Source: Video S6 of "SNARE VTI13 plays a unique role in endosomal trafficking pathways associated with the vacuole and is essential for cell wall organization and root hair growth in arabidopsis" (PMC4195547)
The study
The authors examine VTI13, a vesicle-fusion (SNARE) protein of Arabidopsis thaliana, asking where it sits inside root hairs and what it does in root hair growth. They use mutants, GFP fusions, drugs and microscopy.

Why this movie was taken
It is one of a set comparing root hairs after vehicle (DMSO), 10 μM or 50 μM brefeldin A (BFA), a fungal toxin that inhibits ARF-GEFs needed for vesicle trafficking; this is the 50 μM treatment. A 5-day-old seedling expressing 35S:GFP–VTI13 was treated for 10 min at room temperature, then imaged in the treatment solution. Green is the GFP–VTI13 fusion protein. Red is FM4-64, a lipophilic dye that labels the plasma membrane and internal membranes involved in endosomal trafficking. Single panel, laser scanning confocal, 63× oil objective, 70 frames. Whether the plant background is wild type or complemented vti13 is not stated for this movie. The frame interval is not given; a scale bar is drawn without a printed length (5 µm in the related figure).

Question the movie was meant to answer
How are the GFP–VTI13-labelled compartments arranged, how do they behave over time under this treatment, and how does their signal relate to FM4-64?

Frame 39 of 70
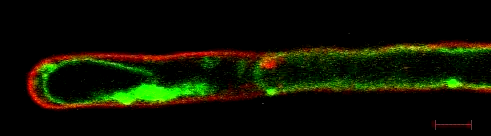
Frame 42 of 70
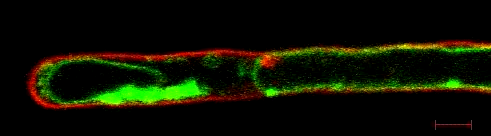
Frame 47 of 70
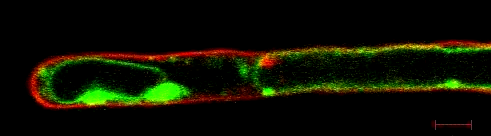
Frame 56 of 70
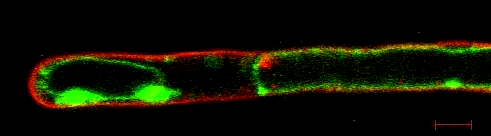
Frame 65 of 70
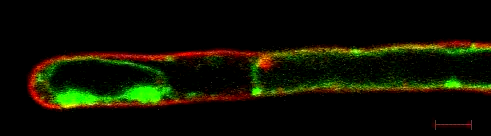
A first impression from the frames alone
The dense mass may be folded or stacked vacuolar membrane rather than a separate organelle. Seen: the mounds push into the dark lumen with a fuzzy upper edge, and no separate sharp vacuolar boundary is resolved over most of their tops. The bridge between them looks continuous with the VTI13 line along the compartment floor. Known: bright folded or stacked vacuolar membranes (bulbs) occur with GFP tonoplast markers, and GFP fusions that self-associate can zip membranes together when overexpressed. Inference: the mass could be a sliding tonoplast fold made by BFA or by the 35S:GFP fusion itself. Saturation and out-of-plane membrane could equally hide a separating boundary.

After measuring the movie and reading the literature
Bright mass touching the vacuole: fold not shown
In one root hair treated with brefeldin A, a very bright mass of VTI13-labelled material slides under the vacuole at the tip with no visible boundary between them, but the image cannot tell a folded vacuole membrane from a separate clump pressed against it.

The tests that would settle this, a second tonoplast marker, a lumen dye, unsaturated stacks and FRAP, cannot be run here. What follows concerns one mass in one root hair.

A very bright GFP-VTI13 mass lies near the tip vacuole, slides beneath it and separates into two mounds that bulge into the lumen. The first reader saw no separate boundary over the mounds and suggested folded tonoplast.

The observation holds. A distinct line above the mass is found in 0 of 99 column-windows over the left mound and 0 of 46 over the right, against 8 of 51 at the right shoulder, where dips are shallow. The upper edge is mildly fuzzy and the bridge runs into the floor line. 

The interpretation is not established. I added a synthetic tonoplast line to the real profiles: at 0.7 µm above the mounds it was found in 140 of 145, but at 0.4 µm in only 25 of 149. So no well-separated tonoplast lies above the mass, yet one in direct contact would be missed. Most of the mounds are also clipped.

Position leans towards a separate mass. In frames 1-13, 90% of its bright pixels lie behind the closed rear of the apical vacuole; by 67-70 none do. It therefore did not start as a fold of the floor, though a fold of other membrane is possible. The vacuole lengthens backwards as the mass arrives. Against this, lumen area falls by 6-14% depending on threshold and baseline, and the bridge is at first nearly twice as bright and wide as the roof. It later narrows to floor width, but that coincides with a jump at frame 67.

A fold stays possible. In the DMSO control a septum collapses into a small, brief bright heap on the floor, and Fig. 3 shows bulbs in untreated 35S:GFP-VTI13 seedlings. None of 5 other movies shows the large sliding mass, but with one hair per condition neither BFA nor overexpression can be named as cause.

The paper shows this mass in Fig. 5C as a swollen, less mobile compartment and does not, in the passages read, test it with a tonoplast marker. The nearest paper opened, PMC3434187, reports large bright BFA aggregates of a tonoplast marker, unlike bulbs and without a defined membrane. What is left is one root hair example that slides under the vacuole.

Verdict: real appearance, unresolved cause; a cytoplasmic aggregate touching the tonoplast is about 50% likely, a fold about 30%.

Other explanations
1. Folded, stacked or zippered tonoplast (about 30%). For: apparent continuity, the initially doubled bridge, bulbs in Fig. 3A-B of 35S:GFP-VTI13 seedlings, and S4, where a septum retracts into a bright floor heap between frames 27 and 30 and has gone from that spot by frame 32. Against: 90% of the mass starts behind the apical vacuole; the S4 heap is small and brief. Clipping hides any internal layers, so the solid look is not evidence.
2. Nucleus with perinuclear ER, or an ER aggregate (about 10%). For: two rounded lobes, the rear one patchy when dim in frames 18-24. No nuclear or ER marker; untested.
3. Out-of-plane tonoplast above or below the section as the main cause (about 10%). It probably adds to the fuzzy edge in any case; the movie has one plane.
FM4-64 does not decide: nearly all clipped mass pixels have some red (mean 32-46), but both signals were excited at 488 nm, so weak red may be GFP bleed-through.

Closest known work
Nearest: PMC3434187 (opened). BFA gathers TIP1;1-YFP, a tonoplast marker, into large bright aggregates that differ from bulbs and have no defined delimiting membrane, in Arabidopsis hypocotyls. Same: a large bright BFA mass of a tonoplast-associated fusion without a sharp border. Differs: protein, tissue, dose, duration. Left as new: only that a comparable mass in one root hair slides under the vacuole.
PMC4411111 (opened): bulbs are multilayered and continuous with the tonoplast; cites the proposal that GFP dimerization creates bright bulbs and argues it is not the whole story. Differs: spherical bulbs, and no BFA-made mass in the passages read.
PMC6334215 (opened): overexpressed GFP-SYP51, a SNARE, labels tonoplast-associated aggregates and induces bulbing. Differs: protein and transient expression.
PMC4371836 (Segami 2014): could not be opened; known only through PMC4411111.
PMC4195547 (source, opened).

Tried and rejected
Edge sharpness as a test of one or two membranes: differences are small and explicable by clipping and defocus. Lumen area as proof that the mass is outside: it falls 6-14%, so it does not prove it. Red channel as an unclipped view of the mass: bleed-through cannot be separated. Mass/tonoplast brightness ratio against the published bulb ratio: clipping allows only a lower bound. Blob size across movies: display settings differ, and S3 (latrunculin B) also has a large bright cluster. Centroid tracking of the left mound: the mass is one object until it splits, so the front edge and fraction behind the vacuole were used.

